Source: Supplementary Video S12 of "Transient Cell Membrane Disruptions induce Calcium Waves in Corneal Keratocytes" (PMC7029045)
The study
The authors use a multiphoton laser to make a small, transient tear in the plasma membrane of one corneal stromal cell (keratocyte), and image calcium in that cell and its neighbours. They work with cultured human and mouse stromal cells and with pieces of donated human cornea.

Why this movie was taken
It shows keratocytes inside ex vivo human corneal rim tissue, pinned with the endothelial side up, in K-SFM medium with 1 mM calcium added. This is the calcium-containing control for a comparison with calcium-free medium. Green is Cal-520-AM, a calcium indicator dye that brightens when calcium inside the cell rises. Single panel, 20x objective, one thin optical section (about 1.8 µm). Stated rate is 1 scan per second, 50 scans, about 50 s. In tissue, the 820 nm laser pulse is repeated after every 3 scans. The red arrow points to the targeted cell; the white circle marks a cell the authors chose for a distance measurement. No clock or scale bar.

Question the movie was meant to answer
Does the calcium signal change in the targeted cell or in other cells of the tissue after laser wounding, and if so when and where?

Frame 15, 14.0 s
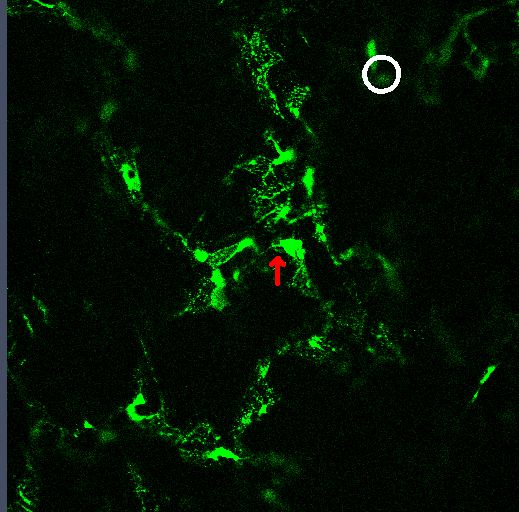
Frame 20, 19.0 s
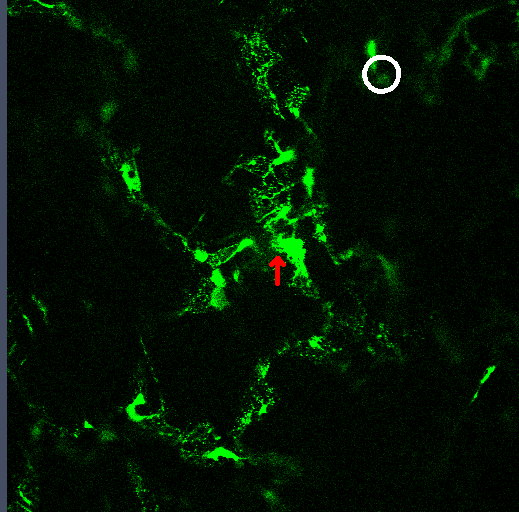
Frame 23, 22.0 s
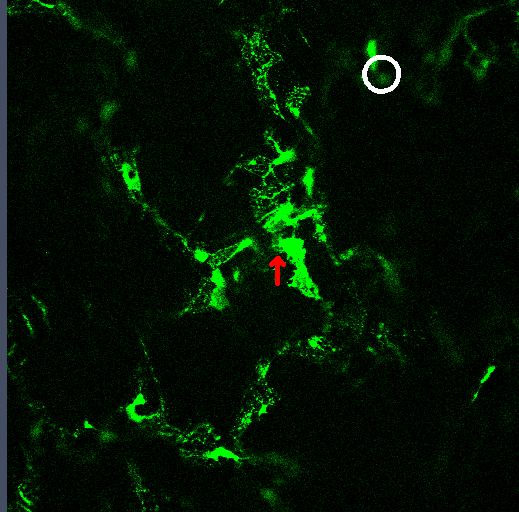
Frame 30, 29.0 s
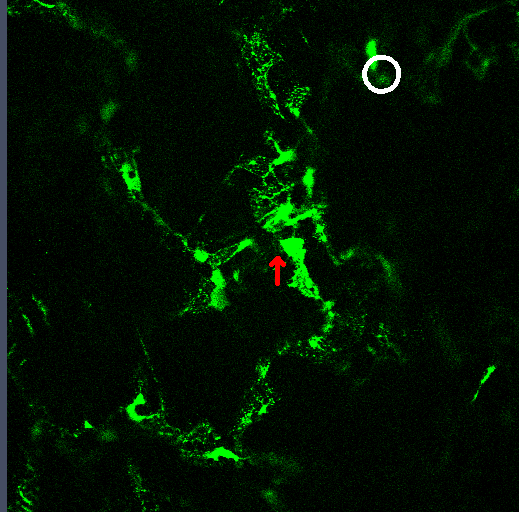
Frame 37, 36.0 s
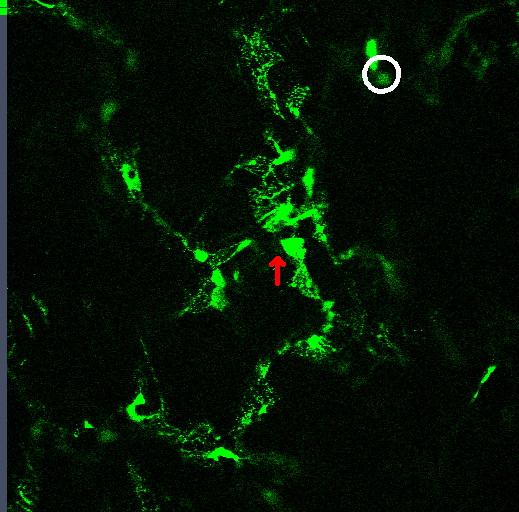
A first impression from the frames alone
Main brightening steps are locked to the scan after each pulse mark. Seen: abrupt steps occur at 10, 13, 16, 19, 25, 31 and 43 s in different structures, each one scan after a block flash (9, 12, 15, 18, 24, 30, 42 s). With a three-scan cycle such agreement is unlikely by chance, although the steps were not chosen blind. Inference, two readings: each pulse adds a packet of signal that pushes the next cell over threshold, so the relay is driven rather than self-propagating; or scanning pauses during each pulse, so several seconds of spread appear as one step and every stated delay is too short.

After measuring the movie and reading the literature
Calcium jumps mostly reflect hidden pauses in imaging
In all five movies examined of laser-wounded human cornea tissue, the calcium signal jumps after every third scan whether it is rising or fading, which fits a microscope that stops imaging for a few seconds around each laser hit better than a laser that pushes the signal onward, so frame number should not be read as seconds.

Two tests that would settle this cannot be run: the file holds no frame times, and all five tissue movies opened are pulsed to the end. What follows is indirect.

When one keratocyte in donated cornea is wounded by a laser, calcium rises there and then in its neighbours. The first reader saw rises arrive in steps, one scan after a green block flashes. That is right. The block recurs every third scan, 17 times, as the stated pulse cycle would give. All seven times listed stand above the scans on either side, though two are weak, and some brightening falls outside the steps.

The reader offered two causes: each pulse pushes the relay on, or imaging pauses. Fading signals help to choose. In five of five tissue movies they step too: the post-mark step is the larger in 570 of 594 rising and 227 of 237 falling blocks, including 47 of 49 that never rose. Pulses that add calcium should not make such places fade in step; missing time would. One count disagrees: large falls in S13 are not locked.

Letting only the post-mark interval vary, the movies prefer 4 to 6 scans. The single-pulse culture movie prefers 1. When scans were removed from that movie to create known gaps, the same staircase appeared, but a true gap of 4 was read as 4 to 8, so the fit shows a gap without measuring it well. The block test also leans toward gaps in the culture control, far less than in tissue (ratios 1.3-1.4 against 4.0-11.5).

A length comes from the paper itself. In Fig. 1b, a culture trial with one pulse, the curves run straight to about 4.1 s and end near 52.4 s, as one 4.1 s gap plus 48 one-second scans would (by eye). If tissue is the same, S12 lasts about 102 s, and the 15 scans from target to patch step take about 30 s. A 2 s pause would give 66 s.

Against a pause alone: falls are smaller than a 4.1 s pause predicts in four of five movies, the stretch is larger near the S13 target, and steps into marked scans are slightly large throughout. A direct pulse effect in the target is not excluded. In the one culture movie, distant cells peak long after the only pulse; in tissue, whether the relay needs repeated pulses is unknown.

The paper scores tissue by distance, not time, and says nothing of a pause in the passages read. The result is a timing caution for these movies.

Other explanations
Each pulse drives the relay, main cause (about 7%). For: locked rises in 5 of 5 tissue movies; larger stretch near the S13 target. Against: locked falls, including 47 of 49 blocks that never rose; in the 1 culture movie a far-left cell peaks near scan 17 and a mid-left cell near scan 24 after a single pulse. Untested in tissue: 5 of 5 movies are pulsed to the end.
Pause plus a direct pulse effect in the irradiated cell (about 35% as an add-on, not exclusive of the pause). For: first target jumps +22 and +19.5. Against: the link, away from the target, has a similar jump, +23.2. Cannot be separated without timestamps.
820 nm bleaching makes the falls (about 10% as a local contributor). For: fall ratio in S27 is 11.5, above its rise ratio 5.07. Against: 74 of 78 far falling blocks are stepped too.
Drift, duplicate frames or marker contamination (under 2%). Against; marker area masked.
Chance or non-blind choice (under 1%). Against: blind tests in 5 of 5 tissue movies.

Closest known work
Nearest opened: PMC7029045, the source (passages). Same movies; it gives the pulse cycle and plots a single-pulse gap in Fig. 1b. Left as new: the locked staircase in 5 of 5 tissue movies and the resulting doubt about their clock. That is a caution about method, not new biology.
PMC11023258 (passages opened): same group, corneal epithelium, single-bleach wounding in culture and wounding in rims; no pause in the passages seen.
PMC5769656 (passages opened): needle wounds in MDCK cells with calcium signalling in neighbours; no pulse cycle.
PMC3629559 (not opened): laser-wound calcium wave in fly epidermis.
PMC3415426 (not opened): bleaching during FRAP image capture. That bleaching can interrupt scanning is background instrument knowledge; no paper opened states it for this protocol.

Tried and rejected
Tissue drift as a calcium-free clock: too small. Change in stable textured tiles was highest at phase 1 in 5 of 5 tissue movies but clearly beyond error only in S14 and S27.
First culture fit wrongly preferred a long phase-1 interval because its first scan holds the wound response; removed by dropping two frames.
A second free interval into the marked scan gave 0.75-2.5, inconsistent.
Fitted pause lengths as exact: rejected after the positive control, where true gaps of 4 came back as 4-8 and one undecimated case (true 1) came back as 2. Bootstrap intervals in a check are therefore too narrow and are not quoted.
Locked large falls in S13: not found on the large-step count (47/57/53), found on the triplet test (27 of 29).

